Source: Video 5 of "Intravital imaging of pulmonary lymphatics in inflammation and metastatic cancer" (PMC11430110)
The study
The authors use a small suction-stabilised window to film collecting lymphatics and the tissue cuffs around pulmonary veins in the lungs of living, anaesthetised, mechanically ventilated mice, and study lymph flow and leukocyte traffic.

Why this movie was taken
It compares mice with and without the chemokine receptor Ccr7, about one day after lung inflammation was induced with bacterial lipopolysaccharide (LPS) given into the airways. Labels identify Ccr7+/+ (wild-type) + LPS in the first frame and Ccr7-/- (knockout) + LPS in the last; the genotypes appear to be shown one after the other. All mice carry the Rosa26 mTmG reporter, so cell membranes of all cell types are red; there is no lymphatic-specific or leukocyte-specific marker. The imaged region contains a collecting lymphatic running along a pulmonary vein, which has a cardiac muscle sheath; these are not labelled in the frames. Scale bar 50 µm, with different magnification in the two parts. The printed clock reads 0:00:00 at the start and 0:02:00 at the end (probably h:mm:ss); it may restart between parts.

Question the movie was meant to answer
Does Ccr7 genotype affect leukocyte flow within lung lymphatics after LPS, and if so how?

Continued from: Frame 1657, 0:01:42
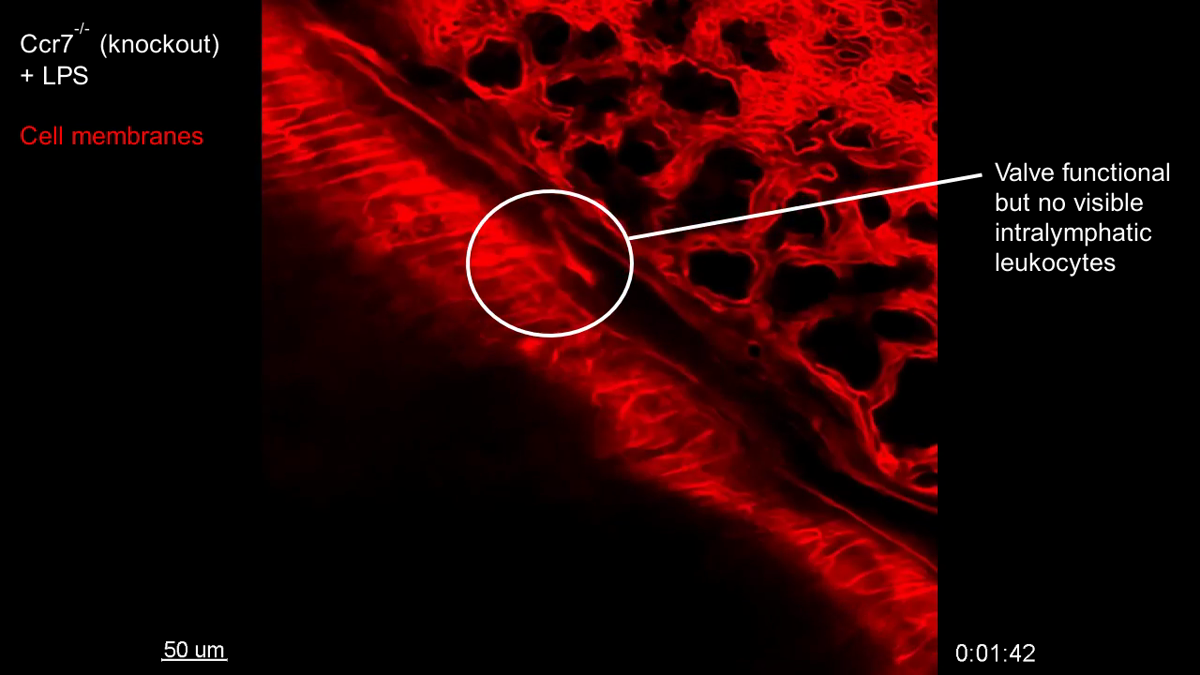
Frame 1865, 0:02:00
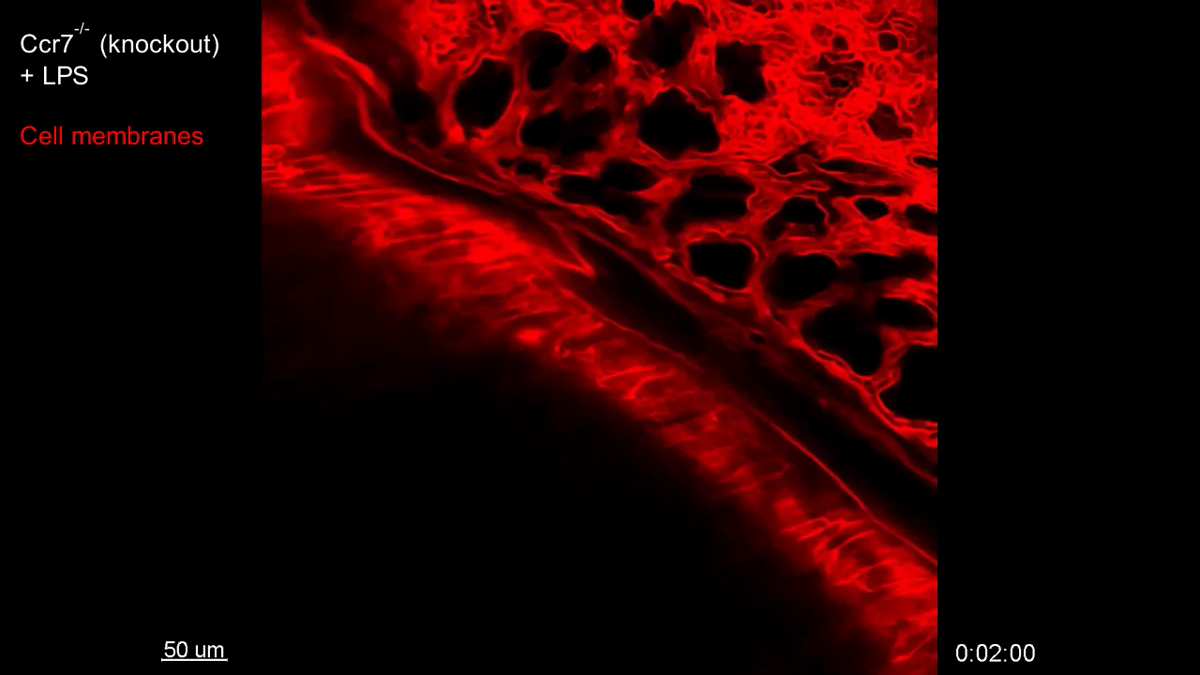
The knockout's collector completes two minutes without a recognisable free leukocyte, while the lung and vein keep displacing it. The valve limbs splay apart at their bases at about 0:01:44–0:01:46 and are slim by 0:01:48, then splay again at 0:01:57. By 0:02:00 they form a V meeting at the tip, with a broad, empty lumen beyond. The sheath bulge far along the channel at 0:01:54 and the one beside the valve at 0:01:57 belong to the same passage of the rhythmic motion, so the valve stays slim until that motion reaches its level. Alveoli meanwhile shrink and expand about once a second in the sampled views, probably with ventilation. Whether heart or breath moves the leaflets cannot be told here; a companion movie of this study labels valve opening after LPS as not dependent on ventilation.

With cells streaming through the wild-type vessel, the simplest reading is that CCR7 loss reduces leukocyte entry, probably of dendritic cells and T cells, while the valve remains mobile. In other work T cells need CCR7 to leave the normal lung, and far fewer leave acutely inflamed tissue without it [PMC3994085]. Lymph speed is untested here without tracers, and one vessel per genotype, differing in calibre and filmed in one plane, cannot establish the size of the effect.

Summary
Lung collecting lymphatics carry interstitial fluid and leukocytes toward lymph nodes. About a day after LPS, the wild-type collector held a steady stream of probable leukocytes moving one way: they approached the convex face of the probable valve fold and left from its concave pocket. The large cell starting there at 0:00:00 travelled about 140 µm in 13 s, and another about 60 µm between 0:01:16 and 0:01:20. These speeds of 11–13 µm/s are far above crawling, so lymph carried them, in stop-and-go fashion. One cell settled in the pocket at about 0:00:52 and was still there at 0:01:21 while others passed.

In a different mouse, with the clock restarted, the Ccr7 knockout's collector showed no recognisable free leukocyte from 0:00:00 to 0:02:00. A rhythmic displacement of the whole region crossed the view every 10–12 s, as a fast heartbeat or breath caught at successive scan positions would. Whenever it reached the valve (for example 0:00:09, 0:00:28, 0:01:08, 0:01:32, 0:01:57), the leaflets splayed at their bases, then slimmed.

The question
The movie answers partly. Losing Ccr7 is associated with far fewer leukocytes travelling in the lymphatic: cells stream through the wild-type vessel from 0:00:00 to 0:01:21, whereas knockout frames from 0:00:00 to 0:02:00 show none. The mobile valve, labelled functional by the authors, makes a missing drainage route less likely, though its tips are not seen to part. Reduced entry of CCR7-dependent dendritic cells and T cells is the simplest explanation; T cells elsewhere need CCR7 to leave normal lung [PMC3994085]. Entry itself was not filmed. Cell speed is measured only in the wild type, so an effect of Ccr7 on flow speed is untested. One vessel per genotype, differing in calibre and magnification, in one plane, without an untreated control or leukocyte marker, cannot establish effect size.

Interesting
1. The heartbeat may work the valve. In the knockout, leaflets splay with each passage of the regional motion, even after allowing for displacement of nearby alveoli, and a companion movie labels valve opening after LPS as not dependent on ventilation. Confidence is moderate for leaflet movement, low for its cause and for propulsion. Injected tracer with ECG-gated imaging and brief ventilation pauses would test it.

2. The wild-type valve pocket can hold a cell. One stays there for nearly 30 s, within about 5 µm for the last 20 s, while neighbours leave at over 10 µm/s. Confidence is high for retention, low for adhesion over trapping in slow flow. Inert beads with labelled leukocytes, or integrin blockade, would distinguish these.

3. Some wild-type cells travel together. Two keep about 15 µm apart for some 60 µm at 0:00:19–0:00:23, and two strand-linked profiles drift at 0:01:11–0:01:14. These could be dendritic cell–T cell contacts, which occur in lymphatic capillaries of inflamed skin [PMC6440485]. Confidence is low, because cells sharing a streamline look similar. Separate dendritic-cell and T-cell reporters would test it.

